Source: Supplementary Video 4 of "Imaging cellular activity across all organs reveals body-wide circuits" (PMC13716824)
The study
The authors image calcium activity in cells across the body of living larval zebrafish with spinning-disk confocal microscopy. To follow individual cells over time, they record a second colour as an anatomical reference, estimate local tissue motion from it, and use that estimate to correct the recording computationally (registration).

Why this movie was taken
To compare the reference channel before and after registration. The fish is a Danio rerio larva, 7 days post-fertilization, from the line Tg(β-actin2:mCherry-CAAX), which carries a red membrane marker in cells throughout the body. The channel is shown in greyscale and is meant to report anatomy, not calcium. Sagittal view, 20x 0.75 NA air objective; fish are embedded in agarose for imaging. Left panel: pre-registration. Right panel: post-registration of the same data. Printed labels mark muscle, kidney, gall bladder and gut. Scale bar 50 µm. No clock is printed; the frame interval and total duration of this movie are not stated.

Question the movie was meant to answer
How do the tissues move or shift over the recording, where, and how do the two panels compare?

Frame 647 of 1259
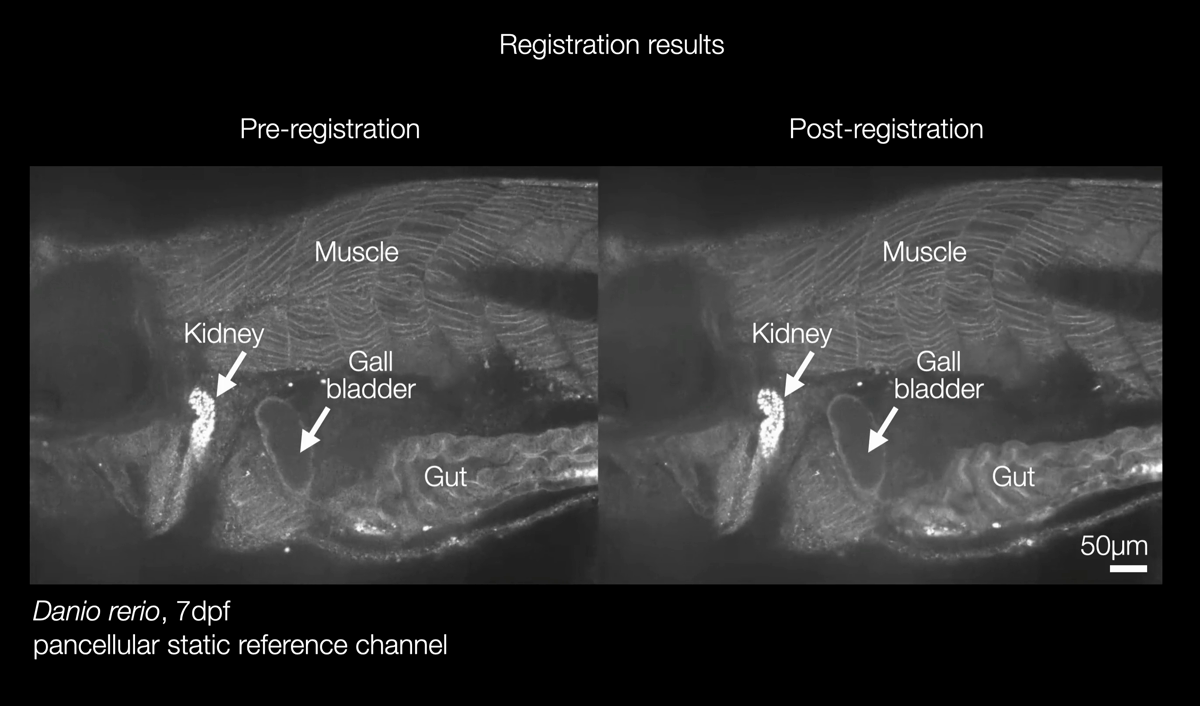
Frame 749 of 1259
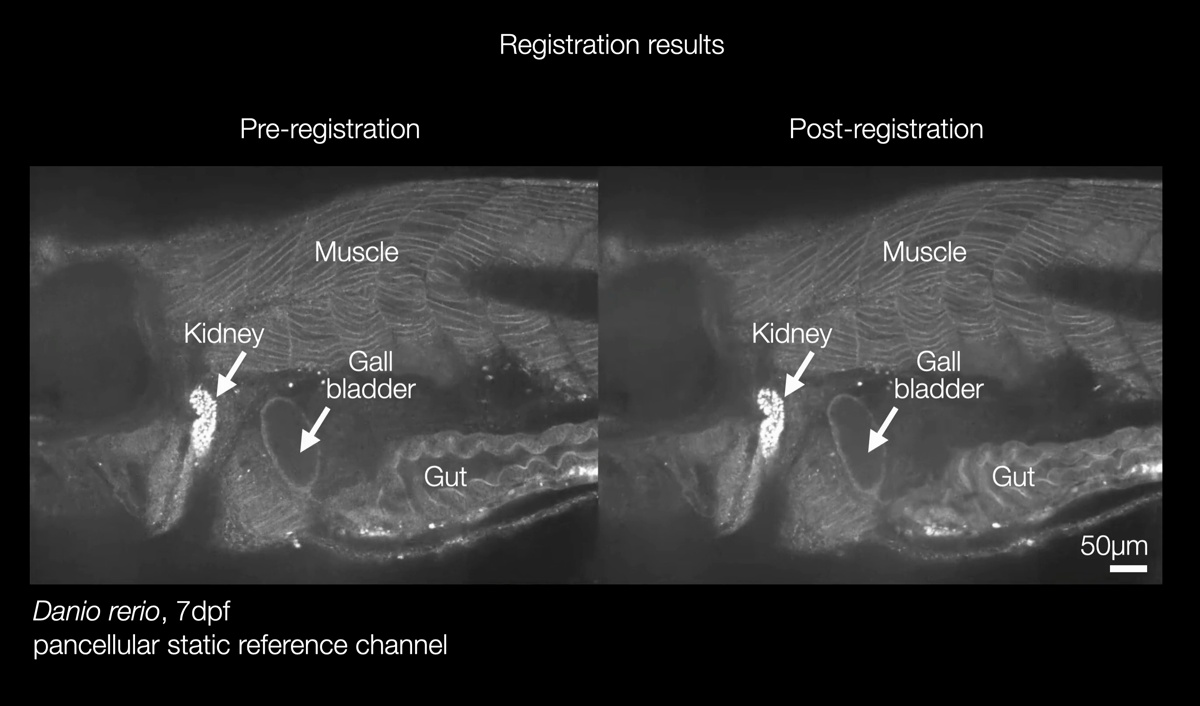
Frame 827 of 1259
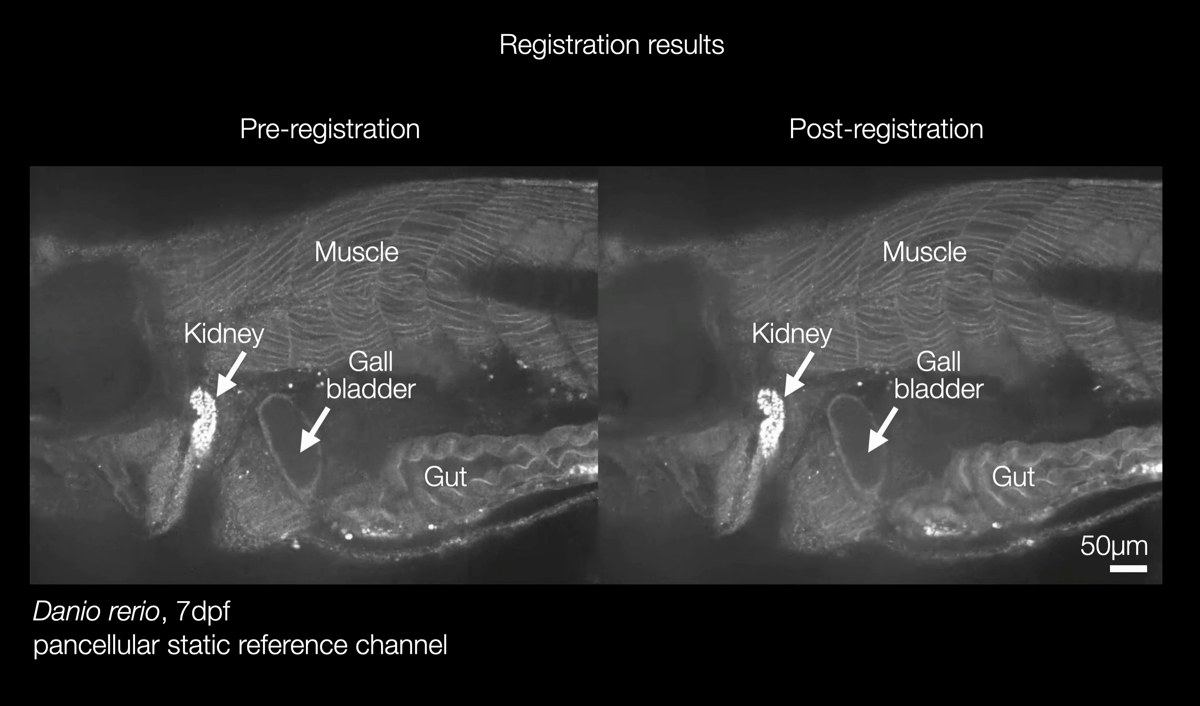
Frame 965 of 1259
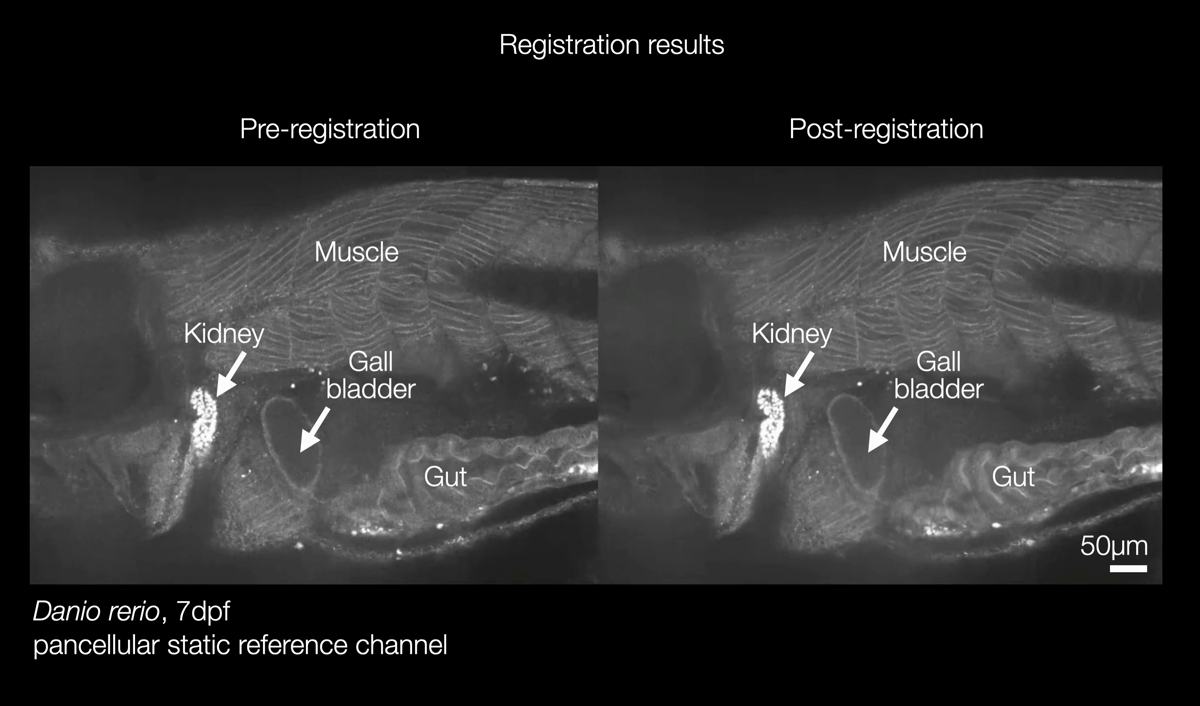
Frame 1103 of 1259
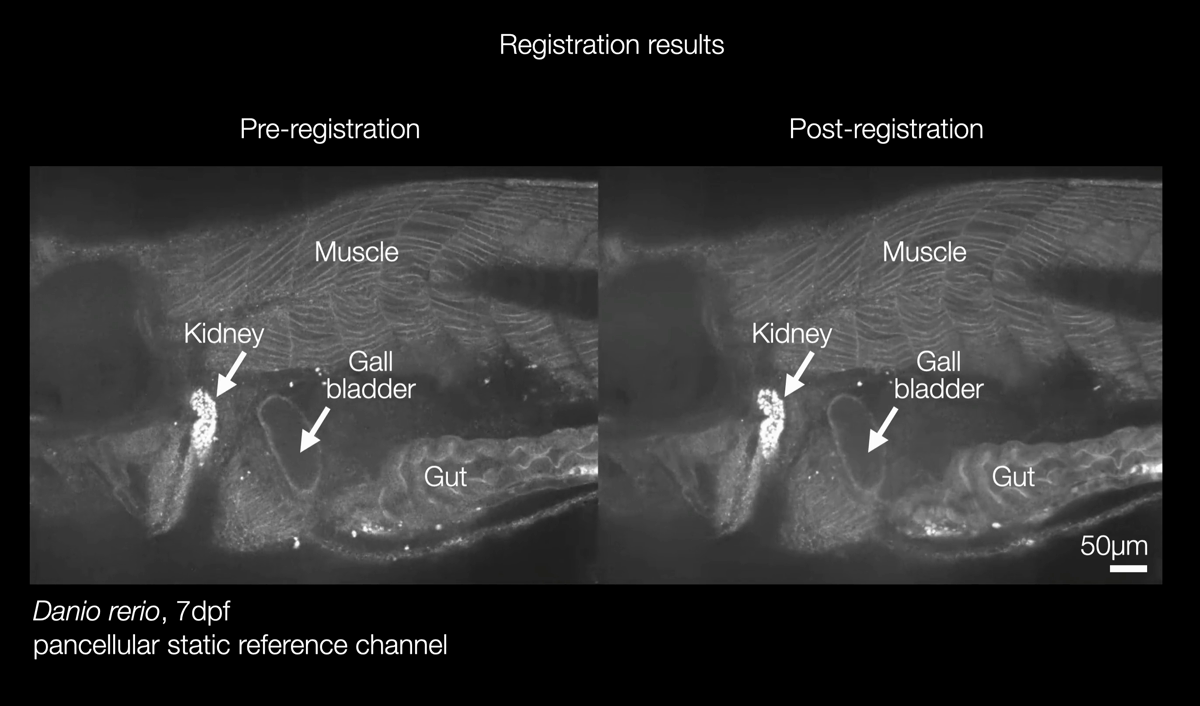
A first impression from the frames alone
Bouts of brief gut contractions are followed, twice, by wide lumen opening and slow or pending closure. Seen: the epithelia start pressed together. Abrupt one-step deformations at about 595, 619 and 667 are followed by a scalloped open lumen (694-788), which closes gradually by about 1008-1102. A second bout at about 1117 and 1141 is followed by a wider opening at 1196-1259. Inference: repeated order suggests a slow contract-then-relax-and-fill cycle on top of fast contractions. The isolated event near 835 is followed by further closing rather than opening, so a single contraction may not be enough. Only two cycles are seen, and out-of-plane gut movement could contribute.

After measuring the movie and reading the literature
Fish gut opens slowly during squeezing bouts
In one larval zebrafish the gut cavity, seen in a single optical section, opened widely twice, each time during a cluster of brief gut twitches, and closed slowly once in between; whether the twitches cause the opening is untested.

What cannot be tested here comes first: with one plane, one fish and two openings, neither true lumen volume nor cause can be decided.

What is seen is clear. In the unregistered panel the folded gut epithelium starts pressed together, separates into a scalloped cavity, closes slowly and separates again. The open fraction goes from about 0.016 to 0.45 at frame 685, back to about 0.07 by 1030-1100, and to 0.41 at 1237, with the same shape at four of four thresholds. The dorsal outer wall rises 5-10 px, about 7-13 µm, and mostly returns, as a distending tube would. Registered images show no opening; that the correction warps it shut is inference.

Brief one-step deformations are also real. Of 17 counted, 13 fall in two clusters that overlap the two openings, and four are isolated; none of the four is followed by opening. Fifteen of 17 are not among the leading muscle transients at the same step, but 889 and 1039 are, 1039 also appears in skin, and 541 follows a large muscle twitch at 535. Spacing of about four steps recurs within clusters, yet that test was devised afterwards, ignores clustering and may alias a faster rhythm.

The proposed order is only partly right. In bout 1 the lumen starts to rise at 559, before the event at 595, and goes on rising between events. In bout 2 the events at 1039, 1069 and 1093 bring no opening, and the surge follows 1141. Bouts and openings overlap, without a fixed leader. 'Wider the second time' depends on threshold.

Whole-body drift is unlikely, since sampled muscle, kidney and liver stay at 0.92 or above in correlation with the start while gut falls to about 0.42. However, gallbladder and ventral skin drop to about 0.8, so local sliding or rolling through the plane keeps about one chance in four. Two other movies show nothing comparable but are not fair tests.

The paper treats such motion as something to correct. Extended Data Fig. 2, opened in the peer review file, compares endpoints and calls gut the hardest region. I found no lumen time course, but Fig. 1 images and several extended figures were unavailable. The nearest opened paper, PMC8821699, already describes regular and slower strong gut movements in larvae, fed or unfed. What is left is a descriptive case: ordinary motility with two wide, slow openings in one fish.

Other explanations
1. The gut rolls or slides through the single plane, so only the section changes; about 0.25. For: bright structures at the ventral wall come and go; gallbladder and skin drift. Against: outer wall expands and recovers with the lumen in 3 of 3 columns. Needs a z-stack.
2. Within the main explanation, distension comes first and triggers contractions; about 0.35 of that share. For: bout 1 lumen rises at 559 before 595. Against: weak events at 541 and 568 surround that rise, and bout 2 transients precede the surge.
3. Body twitch or whole-body focus drift; about 0.07. For: muscle transients at 535 (z=49) and 1003 (z=13) precede both bouts, and 889 and 1039 coincide with muscle. Against: muscle transients at 706 and 769 have no bout, and 15 of 17 gut transients are not among the leading muscle transients at the same step.
4. Bleaching or display scaling; about 0.03. Against: reversal of the trend, moving boundaries, 4 of 4 thresholds.
5. Separate question: the four-step spacing may be an undersampled faster rhythm or partly an effect of clustering. Not excluded.

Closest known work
Nearest: PMC8821699 (opened, a check, passages). Same: larval zebrafish gut with a regular weaker movement (1.7 cycles/min at 7 dpf) and slower strong events, including without feeding; optogenetic constriction closes the lumen. Differs: distal intestine, and no lumen-opening time course in the passages read. Left as new: a description, in two openings of one fish, of wide slow anterior-to-mid gut opening overlapping clusters of transients.
PMC11708011 (opened): gut waves about 2/min at 6 dpf; frequency and amplitude only.
PMC11602112 (opened): bulb contraction frequency 0.036/s at 5 dpf.
PMC6357389 (opened): bulb peristalsis frequency and transit, 7 dpf.
PMC7859111 (review, opened): anterograde and retrograde contractions.
Not opened, search hits only: PMC6568239, PMC7877642 (ballan wrasse motility), PMC5256163 (mammalian migrating motor complex).

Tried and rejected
First crops looked at the dark cavity below the gut; corrected in a check. Tried: four cut-offs for bleaching, six comparison regions for drift. Rejected: 'contract first, open afterwards' for bout 1; 'second opening wider'. Direction of opening along the gut could not be read because folds enter the bands. Real time is unknown: four steps are about 13 s if every volume at 0.3 Hz is shown, about 90 s if the movie spans 1 h. Not run: a null for event spacing that preserves clustering; a statistical test of opening against transients, which two bouts cannot support; other dorsal-view movies.

